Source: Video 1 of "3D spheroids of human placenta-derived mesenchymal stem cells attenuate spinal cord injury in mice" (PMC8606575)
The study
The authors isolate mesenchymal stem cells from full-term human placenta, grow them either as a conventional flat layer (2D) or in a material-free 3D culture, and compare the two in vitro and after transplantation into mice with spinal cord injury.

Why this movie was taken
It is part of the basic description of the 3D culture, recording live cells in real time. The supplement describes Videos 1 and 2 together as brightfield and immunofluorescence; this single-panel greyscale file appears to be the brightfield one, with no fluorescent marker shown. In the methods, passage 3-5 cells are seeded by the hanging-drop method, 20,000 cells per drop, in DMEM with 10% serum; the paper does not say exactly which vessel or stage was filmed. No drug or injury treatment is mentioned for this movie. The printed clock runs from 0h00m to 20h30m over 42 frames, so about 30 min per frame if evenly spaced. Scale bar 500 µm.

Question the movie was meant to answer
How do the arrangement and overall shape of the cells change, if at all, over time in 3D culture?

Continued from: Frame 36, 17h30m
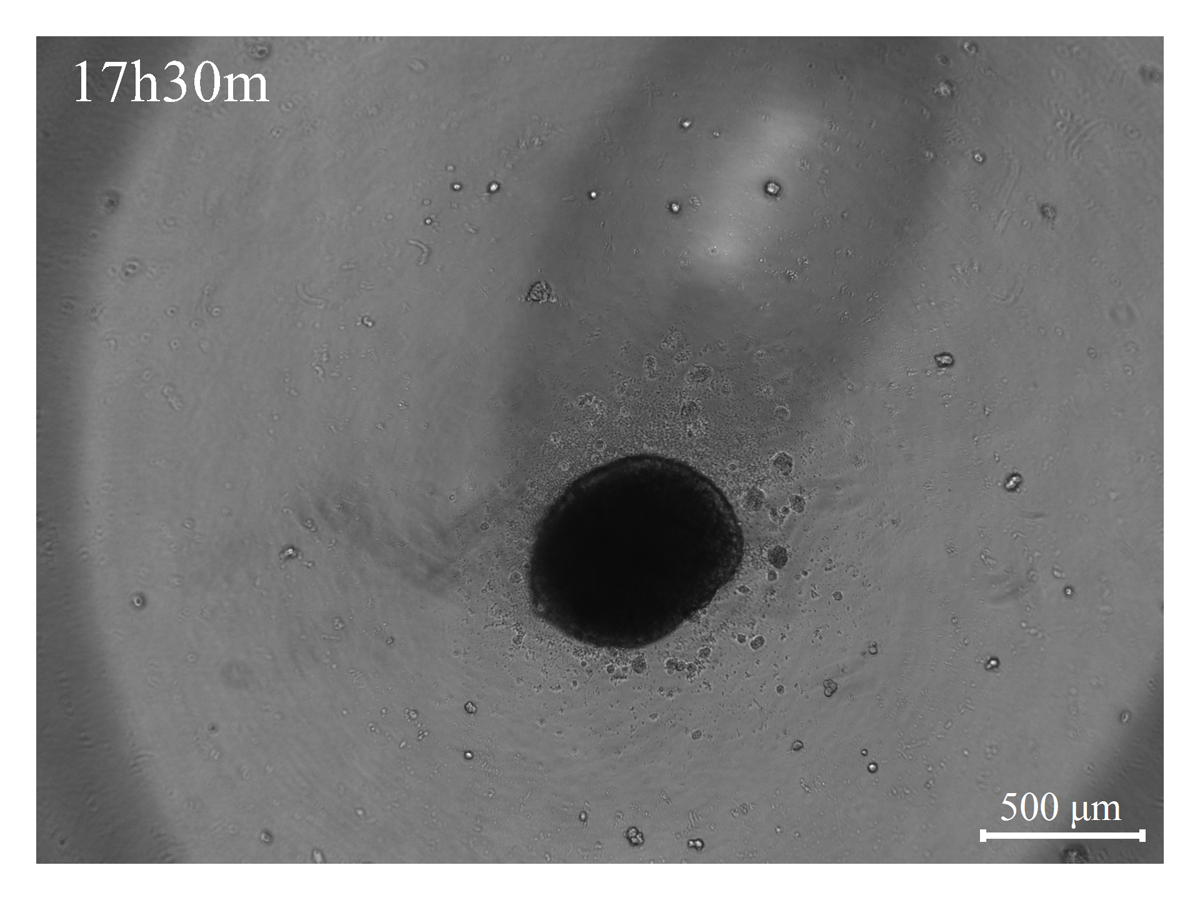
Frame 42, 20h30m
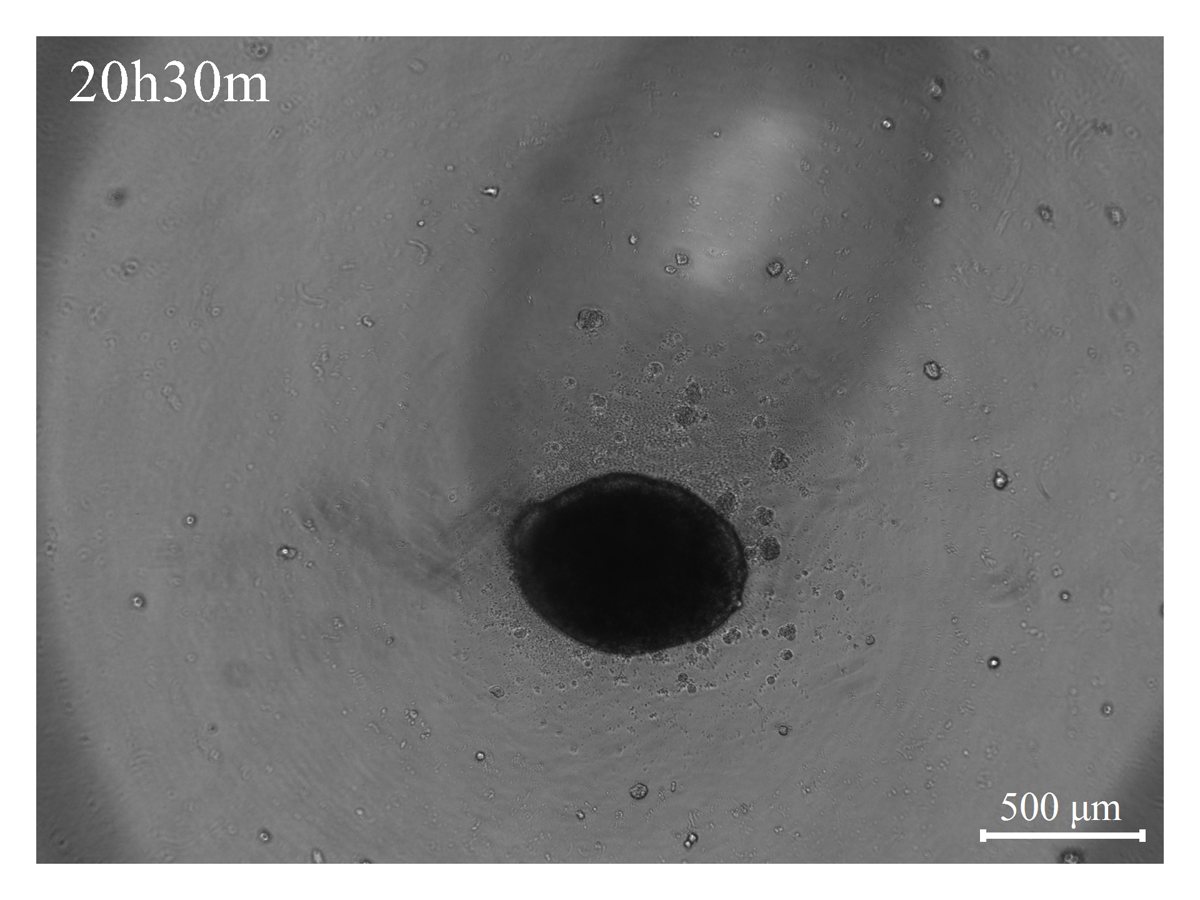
The stem cells now hold together as one smooth, opaque spheroid, but it does not keep rounding: over three hours it becomes more oval, its long axis growing from about 660 to 730 µm while the short axis stays near 550 µm, and that axis swings by roughly 35 degrees. Turning within the image plane cannot lengthen an outline, so the body must also be tilting, flattening or flowing. The companion fluorescence movie favours tilting: the pattern of cells on the imaged face slides about 60 µm across the outline, carrying the docked clump with it, as if the body were slowly rolling. Movement of surface cells over the core could look similar. A translucent fringe emerges at the end this pattern is leaving, so it is probably a thinner part turning into view, though newly attached cells are possible. A steady approach to a sphere under surface tension alone is too simple an account.

Small clumps still converge: one well away from the spheroid moves about 180 µm inward and rounds up, and others beside the spheroid come to abut it. Many loose cells remain outside at 20h30m. Over the movie, the cells change from a folded, lobed sheet into a cohesive oval body, mainly by merging and reshaping. Late compaction is not seen: projected area rises by about 6-8% in these three hours.

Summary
Placental mesenchymal stem cells, with little firm substrate to spread on, stick to one another and build a cohesive body. At 0h00m many are already in an irregular, gapped mass with a loose arm and round single cells alongside. By 0h30m the sheet has slid and folded, nearly closing the gap in brightfield, and by 2h30m it is more continuous, opaque and shorter (about 770 to 670 µm). From then to about 14h30m the cells mainly smooth their edges and fuse the arm into the body, and by 17h30m the last notch has filled. By 20h30m they form a smooth oval, about 735 by 570 µm. Detached clumps tighten and move inward; one docks at the upper end by 3h30m, another at the lower edge by about 14h30m, and a third in the notch by about 15h30m, each probably fusing.

Cell-cell adhesion and cortical tension probably drive merging and rounding, while settling or fluid movement probably brings clumps together. In other work, placental MSCs in hanging drops gained cadherins but lost integrin β1 and stress fibres [PMC5431137], so strong stress-fibre contraction need not be assumed. Brightfield shows none of these molecules. Projected area does not fall after the early shortening and rises slightly after 17h30m, so the late change is reshaping rather than demonstrable compaction.

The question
The cells change from a folded, lobed sheet with scattered neighbours into one smooth, opaque, oval spheroid. The order is gap closure (0h00m to 2h30m), arm shortening and fusion (2h30m to 14h30m), notch filling (by 17h30m), then a more oval outline (to 20h30m). Shape does not move steadily toward a sphere, and loose cells remain outside at the end.

The movie answers clearly for the outline and grouping of this aggregate, and the companion fluorescence movie of the same aggregate shows the same sequence. The answer is only partial overall. One projection cannot give thickness, volume or internal cell arrangement. The opaque core hides single cells, assembly began before 0h00m, and this is one aggregate without a 2D comparison.

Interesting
1. Small clumps round sooner than the main aggregate. One shrinks from about 170 to 130 µm and is nearly round by 5h30m, while the main body needs about 17 hours to lose its lobes. This fits tissue flowing like a viscous liquid, where rounding time grows with size, although mesenchymal spheroids elsewhere depart from a simple liquid-drop model [PMC7387529]. Confidence is moderate, since starting shapes differ. Test: seed graded cell numbers, time rounding and fusion, and repeat with blebbistatin.

2. The aggregate's long axis begins to swing at about 16h00m, and the outline then becomes clearly more oval. Its imaged face, with a docked clump on it, slides across the outline in the fluorescence movie, which favours slow rolling or tilting over in-plane rotation alone; flattening and surface cell flow remain possible. The change is certain in projection; its cause is not. Test: light-sheet imaging of sparsely labelled nuclei.

3. Round cells and fine particles stay outside even beside the spheroid. Most of these cells and small clumps show almost no signal in the fluorescence movie, unlike the aggregate. The label is not identified here and display contrast may hide weak signal, so they may be dying, poorly labelled, weakly adhesive or simply out of contact. Exclusion is visible; poor viability is a guess. Test: live/dead and annexin V staining, cadherin and integrin staining, then re-aggregation of the collected cells.

